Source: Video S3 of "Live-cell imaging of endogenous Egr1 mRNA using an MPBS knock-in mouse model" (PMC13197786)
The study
The authors made a knock-in mouse whose endogenous Egr1 mRNA carries 12 pairs of MS2 and PP7 stem-loops in its 3′UTR. They derived SV40-immortalised embryonic fibroblasts from it and imaged Egr1 transcription and single mRNAs live.

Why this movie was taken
It is an example of the recordings used for single-mRNA tracking in the nucleus. The cells express GFP-tagged coat protein that binds the stem-loops (PP7 coat protein alone, or with MS2 coat protein; the caption does not say which for this cell). Bound GFP marks tagged Egr1 mRNA as spots; unbound GFP gives background. Cells were serum-starved overnight, then given 15% serum at least 30 min before imaging. One greyscale panel, wide-field microscope. The printed clock runs from 0 to 35 s over 346 frames, about 0.1 s per frame, although the legend states 30 ms acquisition. Scale bar 10 µm.

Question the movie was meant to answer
How do individual Egr1 mRNAs behave over time inside the nucleus, and does this differ between spots?

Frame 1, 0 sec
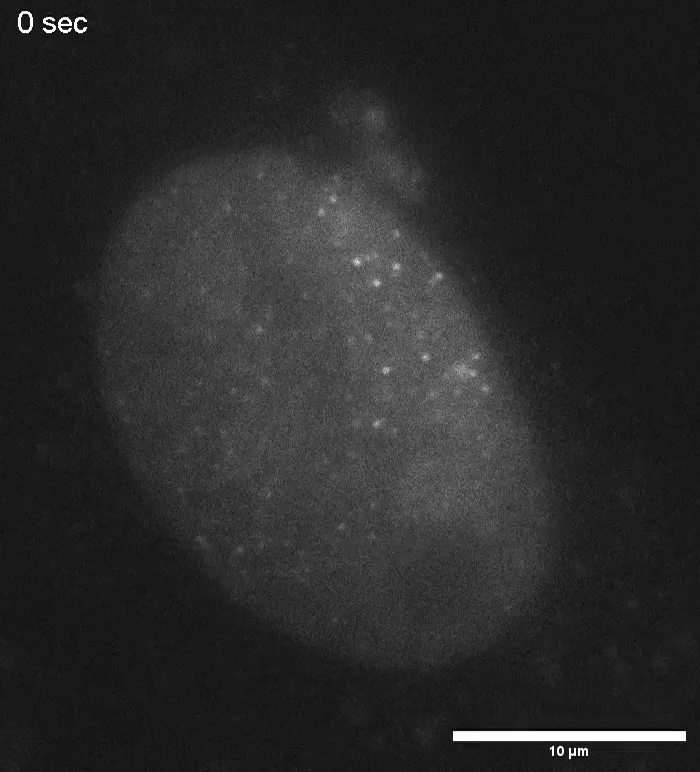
Serum is driving this fibroblast to express Egr1, an immediate-early gene, and the nucleus already holds many tagged transcripts. In fibroblasts generally, growth factors in serum activate ERK signalling, which acts through SRF and its ternary-complex partners such as Elk-1 to switch Egr1 on within minutes, in bursts. Each RNA is processed, released from the gene, diffuses through the spaces between chromatin and leaves through a nuclear pore. Here the stem-loops in the 3′UTR gather many GFP coat proteins onto one RNA, so it stands out as a spot.

Unbound coat protein fills the nucleus and leaves the cytoplasm dim, probably because it carries a nuclear localisation signal. A darker area toward one end may be a nucleolus that excludes it. About a dozen bright spots and many fainter ones lie mostly in one half of the nucleus, perhaps near an active gene or simply where the focal plane favours them. Most bright spots are compact, as expected for single mRNAs, while a broader patch near the nuclear edge could be a transcription site or several RNAs close together. Brightness in one frame cannot separate these, and weak spots may be out of focus. The coming seconds will test which RNAs roam and which are held in place.

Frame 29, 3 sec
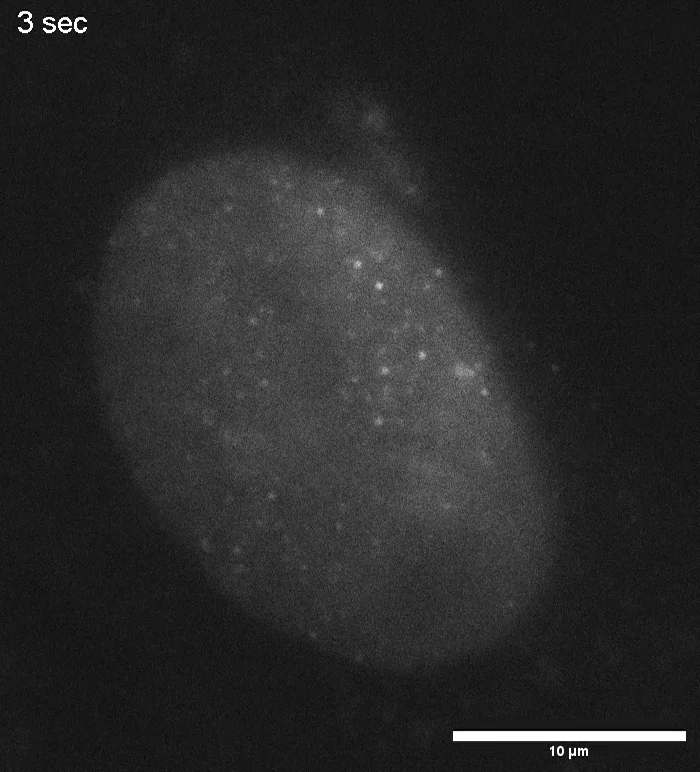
The Egr1 mRNAs already separate into held and mobile molecules. About eight bright spots can be followed throughout these 3 s, each ending within roughly 0.2 µm of its start. They shift in different directions, so they jitter individually rather than drifting with the nucleus. In other mammalian nuclei, freely moving mRNAs typically cover several tenths of a micrometre or more in this time, so these RNAs are probably confined in chromatin-bounded pockets or bound to a nuclear structure.

Holding is not limited to the bright group. Several fainter spots in the opposite half also keep their places for the whole 3 s, while others come and go, consistent with RNAs diffusing through the focal plane. Within the first second a faint RNA appears beside a held one at the nuclear edge, and by 1–3 s it has settled about 0.7 µm away, either newly caught or newly in focus. One bright spot beside the held group dims after the first second and is lost by 3 s; it more likely left focus than was degraded, though loss of GFP signal remains possible.

The broad patch at the nuclear edge stays put while small neighbouring spots change. That favours an anchored transcription site or RNA cluster over a chance overlap, but does not distinguish the two.

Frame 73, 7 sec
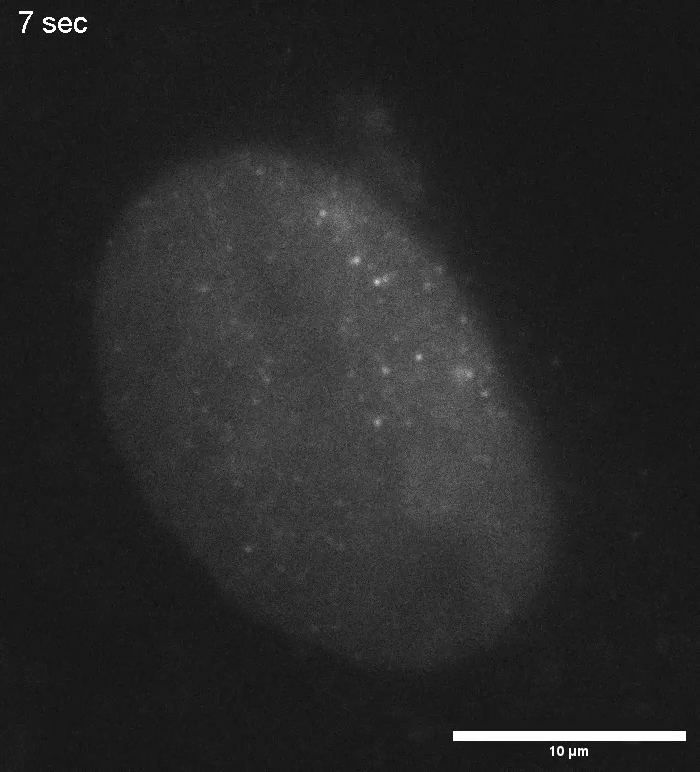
The same Egr1 mRNAs stay held for another 4 s, which strengthens the case for lasting confinement or binding. Eight or so can be followed, each ending within about 0.2 µm of its 3 s position, and the faint RNA that settled near the nuclear edge in the first seconds keeps its place among them. Two bright neighbours end up displaced the same way, but their moment-to-moment jitter is not shared, so this gives no sign that they ride on one patch of chromatin.

Mobile RNAs work around them. Faint, sometimes smeared spots come and go beside that pair, and by 7 s one lies about 0.4 µm from a held RNA. Whether it is a single visitor is unclear, and proximity does not show binding. At about 4 s another RNA comes into view just inside the nuclear edge and stays there to 7 s.

The edge patch has two parts that both keep their places: a broad body and a compact point on its outer side. The point was already there at the start and stands out by 4–5 s, so it is probably one held RNA beside the body. No release from the body is resolved.

A faint spot persists in the cytoplasm about 2.5 µm outside the nucleus, possibly an already exported mRNA.

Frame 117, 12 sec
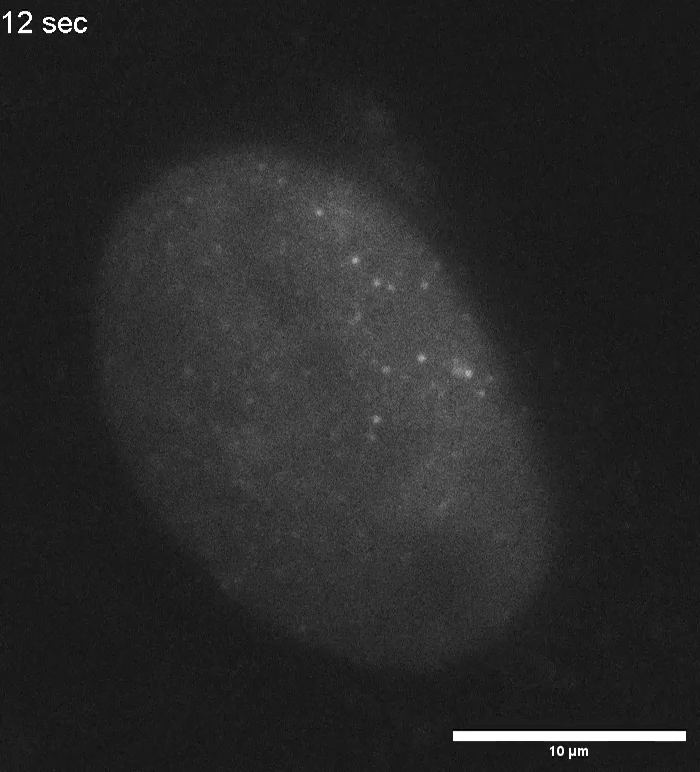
The held Egr1 mRNAs stay held for another 5 s. The same eight or so end within about 0.15 µm of their 7 s positions, so their displacement has not grown with the longer interval. Free diffusion would spread them further, so tethering or tight confinement fits better, although the cause is not visible. The held RNA farthest from the presumed nucleolus dims to about two thirds near 9 s and recovers, probably by moving out of focus and back, since degradation would not reverse.

Mobile RNAs behave differently. The smear beside one held RNA at 7 s fades within about 2 s. A compact spot stands about 0.65 µm away at 12 s, either a returning RNA or a new one, so the earlier proximity was not stable binding.

Holding extends to the opposite half. One fainter RNA there has kept its place since the start and is lost at about 10 s, another lasts to about 12 s, and a third appears near 8 s and stays, so arrivals and losses occur among held RNAs too.

The edge patch and the compact point on its outer side both remain anchored, with no resolved release.

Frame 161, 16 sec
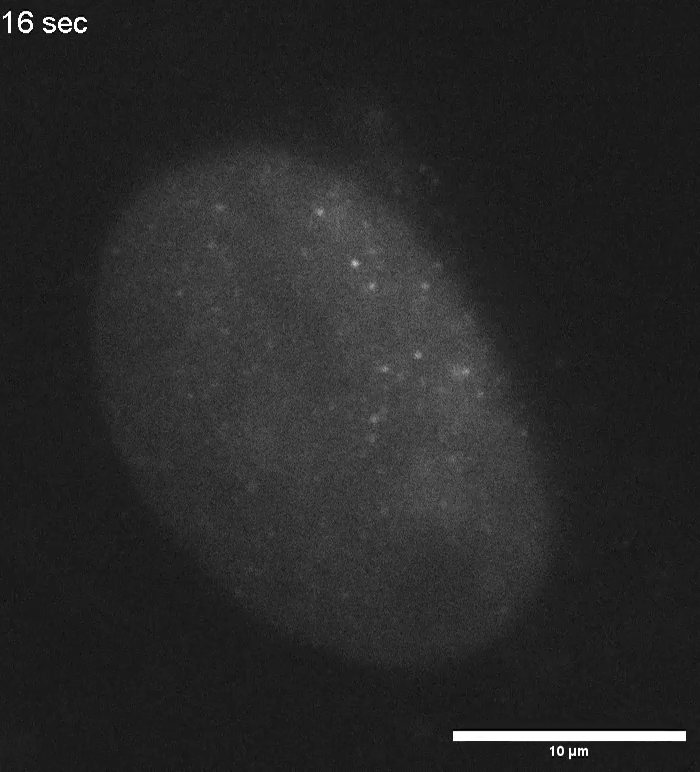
Most of the held Egr1 mRNAs stay confined, though not rigidly fixed. Over these 4 s they end within about 0.2 µm of their 12 s positions; one, the neighbour of the brightest held RNA, moves about 0.25 µm, mostly late in the interval, and dims as it goes. The bright RNA on the central side of the edge patch swings out by roughly 0.15 µm at about 14 s and comes back within a second, as expected for an RNA on a tether or in a small pocket.

The compact RNA that stood about 0.65 µm from a held one lingers for 1–2 s, then weakens and is gone by 16 s while its neighbour remains, so it was probably only passing. In the opposite half many faint spots come and go, consistent with mobile RNAs crossing focus, but at least two keep their places throughout, so held and passing RNAs mix there too.

The edge patch stays anchored and keeps its outer point, with no resolved release. Faint spots appear in the cytoplasm about 2–3 µm outside the nucleus, possibly exported mRNAs, but none is seen crossing the envelope.

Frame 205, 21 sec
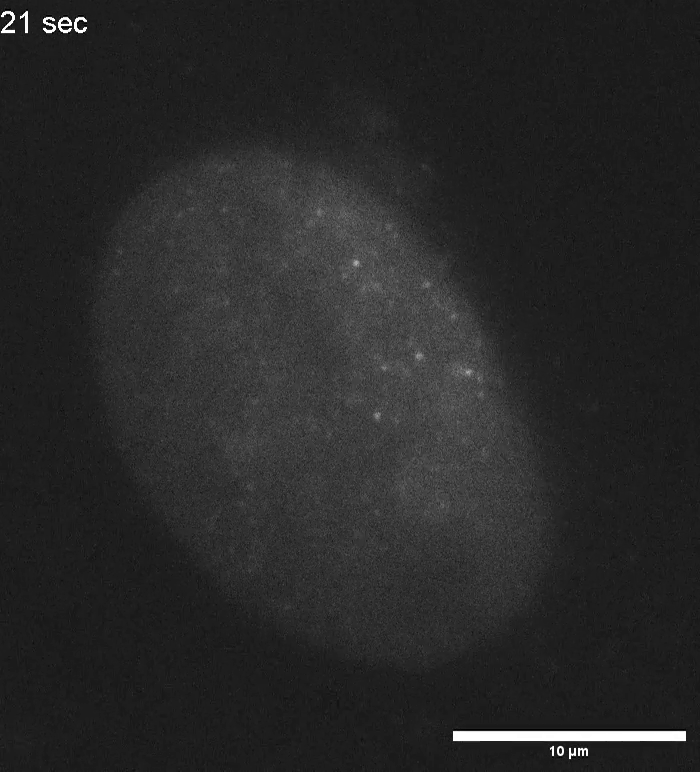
Held Egr1 mRNAs keep their positions, and depth rather than release explains the largest change. About seven still end within 0.2 µm of their 16 s positions. The neighbour of the brightest held RNA, just over 1 µm from it, weakens by 18 s and spreads into a faint blur, but the blur stays at the site through 21 s. That fits an RNA moving out of focus while still confined; a freed RNA would leave, and bleaching alone is less likely because its neighbour stays bright. The held RNA farthest from the presumed nucleolus dims again but keeps its place.

New RNAs arrive as well. By about 19 s two faint spots brighten side by side, roughly 0.5 µm apart, near the nuclear edge. One then fades, while the other, about 1 µm inside the edge, becomes compact and keeps its place to 21 s, as expected if a moving RNA has been caught there or has come into focus. It shows no sign of export.

The edge patch and its outer point both stay anchored, and allowing for the general dimming the broad body keeps its brightness. No release is resolved.

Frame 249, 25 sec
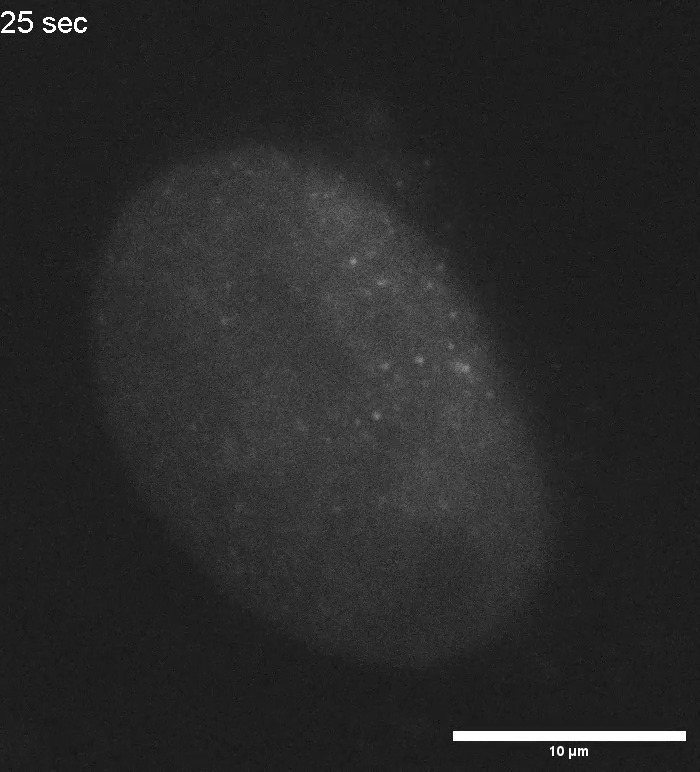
Egr1 mRNA holding outlasts a spell out of focus. At the site that had blurred by 21 s, a compact spot brightens again by 22 s, about 0.2 µm from where it sat at 12–15 s, and remains until 25 s. A second spot stands about 0.7 µm away for a time around 24–25 s. Return to the same place after several seconds fits one confined RNA moving in depth, though another RNA at that site cannot be excluded.

Most other held spots end within about 0.25 µm of their 21 s positions, including the RNA that settled near the nuclear edge at about 19 s. One stays put until 24 s, then shifts about 0.2 µm, as a loosely tethered RNA might. The one farthest from the presumed nucleolus weakens from 23 s and is almost lost by 25 s; it has recovered before.

In the opposite half, faint spots hold nearly the same places from 22 to 25 s, further evidence that holding extends beyond the crowded half.

The edge patch stays anchored, body and outer point alike. Cytoplasmic spots remain visible, possibly exported mRNAs, but no crossing is visible.

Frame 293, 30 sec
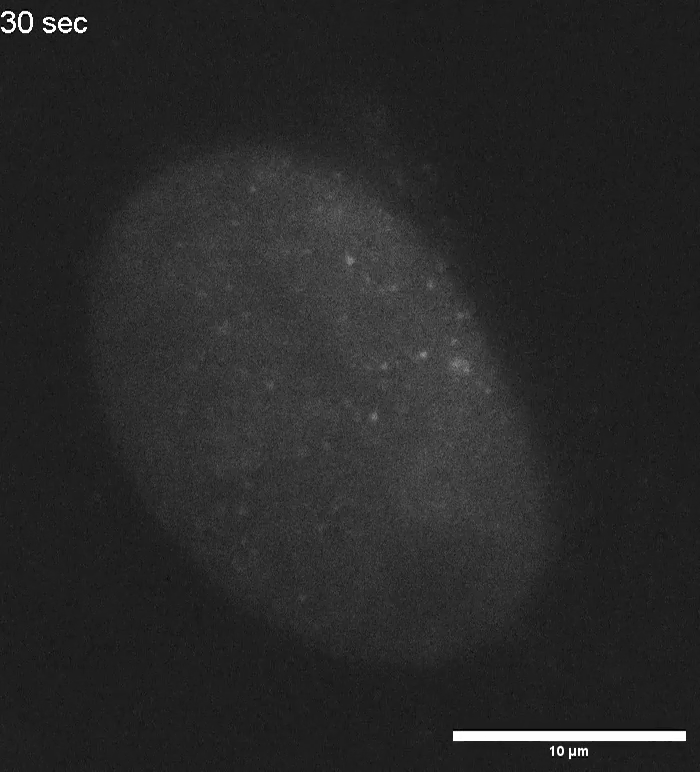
Most held Egr1 mRNAs remain confined, but their hold differs. Most end within about 0.2 µm of their 25 s positions, while one on the central side of the edge patch shifts by about 0.25 µm and one near the nuclear edge by about 0.35 µm, as looser tethers or larger pockets would allow.

The clearest change is at the site 1–2 µm from the brightest held RNA, where a spot returned at 22 s. A second spot joins it by about 26 s, and the two stay roughly 0.4–0.6 µm apart to the end of the interval, dimming and brightening separately. Two RNAs held close together would explain this; a second arriving is likelier than one RNA splitting.

Near the RNA farthest from the presumed nucleolus, which was almost lost at 25 s, a brighter spot stands about 0.4 µm from the old place from 25 s. At 28 s two spots are resolved about 0.3 µm apart; then the newcomer fades, leaving a weak one at the original place. The original RNA had therefore probably only left focus, and a second RNA passed beside it.

The edge patch turns from compact to broad and lobed around 28 s, yet stays anchored with no resolved release. The cytoplasmic spots weaken by 30 s, still with no visible export.

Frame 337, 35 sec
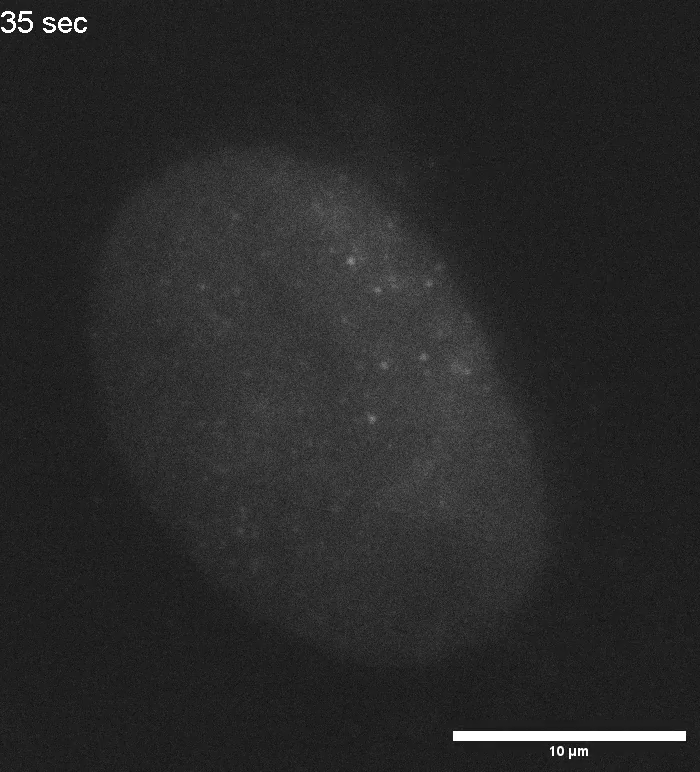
At least five held Egr1 mRNAs are still confined, each ending within about 0.2 µm of its 30 s position. One of them, nearest the centre of the nucleus, smears and dims at 34 s, then is compact again by 35 s, more like a brief excursion than release.

The two neighbouring spots near the brightest RNA are both still there. One becomes compact and bright by 32 s and stays within about 0.1 µm until 35 s; its partner, 0.6–0.7 µm away, is fainter and often smeared. The brightening of one without loss of the other fits two separate RNAs held near each other and moving in depth. In the opposite half, one faint spot keeps recurring within roughly 0.3 µm.

The RNA that settled near the nuclear edge at about 19 s blurs and is lost between about 31 and 32 s, after some 11–12 s in place. It may have been released, left focus or reached a pore; no spot is seen emerging outside. A second spot between it and the edge patch also fades.

The patch dims more than the nuclear background from about 32 s and changes shape, but stays anchored with its outer point.

Over 35 s, then, some Egr1 mRNAs are persistently confined while others pass through; what holds them, and when they are exported, remains unseen.

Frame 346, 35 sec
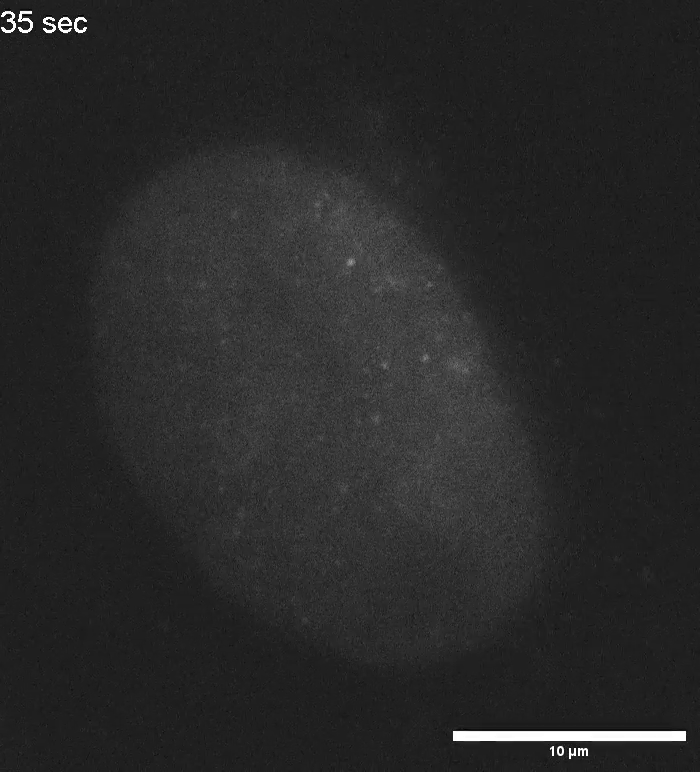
Nothing about the behaviour of Egr1 mRNA changes in this last stretch of under a second. The brightest held RNA and four others end within about 0.1 µm of where they began, and the one nearest the centre of the nucleus within about 0.2 µm. That is too short an interval to test confinement further, so the evidence remains their return to the same places over 35 s. The central RNA and one close to the brightest RNA dim in place, more likely by shifting in depth than by being released.

Two faint RNAs come into view away from the crowded side and each stays nearly still for about half a second. They may be mobile molecules pausing briefly, but they are too weak and too short-lived to show binding.

The edge patch stays anchored, and the compact point on its outer side remains about 0.45 µm from the centre of the broad body, as a held RNA beside a fixed site would. No release or export is resolved, and the cause of holding remains open.

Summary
Serum switches on Egr1, known from other work to act through ERK, Elk-1 and SRF (PMC5364370). New mRNAs leave the gene, move through spaces between chromatin and exit through nuclear pores. GFP coat protein on the stem-loops marks each RNA here, while unbound GFP fills the nucleus.

From 0 s, bright mRNAs crowded one half of the nucleus. By 3 s, about eight stayed within roughly 0.2 µm, while many fainter spots came and went. Five can be followed almost without a break to 35 s, ending within about 0.3 µm of where they began; the nuclear outline itself drifted by nearly that much, which may explain part of it. A sixth settled near the edge in the first seconds and also stayed. Another blurred at 18–21 s without leaving its place, was compact again by 22 s, and had a close neighbour from 26 s. One RNA appeared near the nuclear edge at about 19 s, held for 11–12 s and was lost.

A patch near the nuclear edge, with a compact point on its outer side, changed shape but stayed anchored. Nuclear GFP signal fell by about half, probably by bleaching. No release or export was resolved.

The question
The movie answers this partly. Egr1 mRNAs do differ: some stay confined for tens of seconds, others for about 10 s, and others are visible at one place only briefly. The frames at 0, 7, 21, 30 and 35 s show this best: the brightest held RNA, the one nearest the centre and two between the centre and the edge patch keep their places. Over the same frames most faint spots in the opposite half change.

The RNA near the edge that came, stayed and vanished is the nearest thing to a switch between states, but entering and leaving focus would look the same. Phases of reduced mobility have been tracked in three dimensions for Balbiani ring mRNA in insect nuclei (PMC4333372). Faint spots cannot be followed reliably in wide field, and bleaching favours bright spots. Confinement and binding look alike, and the fractions need tracking in many cells.

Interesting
1. The brightest held mRNAs share one half of the nucleus with the edge patch. They may linger near their gene or in a favourable chromatin region. Fainter RNAs in the opposite half also hold for 10 s or more, so the asymmetry is in number and brightness, not in holding itself. I am confident of it in this plane, but not of its cause. Three-dimensional imaging with Egr1 DNA FISH and speckle labelling would test it.

2. The edge patch stays in place while its lobes change. It could be an active gene or a cluster of several RNAs. Its broad body gives roughly the light of two to four single RNAs here, whereas transcription sites in the study's burst recordings of other cells are compact and can far outshine single RNAs. A weak or defocused gene, or a few RNAs, would fit. Intron FISH could identify a transcription site, and blocking initiation should make nascent RNA there run down as existing transcripts finish.

3. A diffuse cytoplasmic patch beside the nucleus is clear at 0 s and has lost about two thirds of its signal by 21 s. It fades faster than the nuclear GFP, losing over a fifth in the first 2 s against about a twentieth, which leans toward autofluorescent material over coat-protein aggregates or stem-loop decay fragments. Confidence is low. Cells without GFP, cells with GFP but no stem-loops, and FISH with separate coding-region and stem-loop probes would separate these.

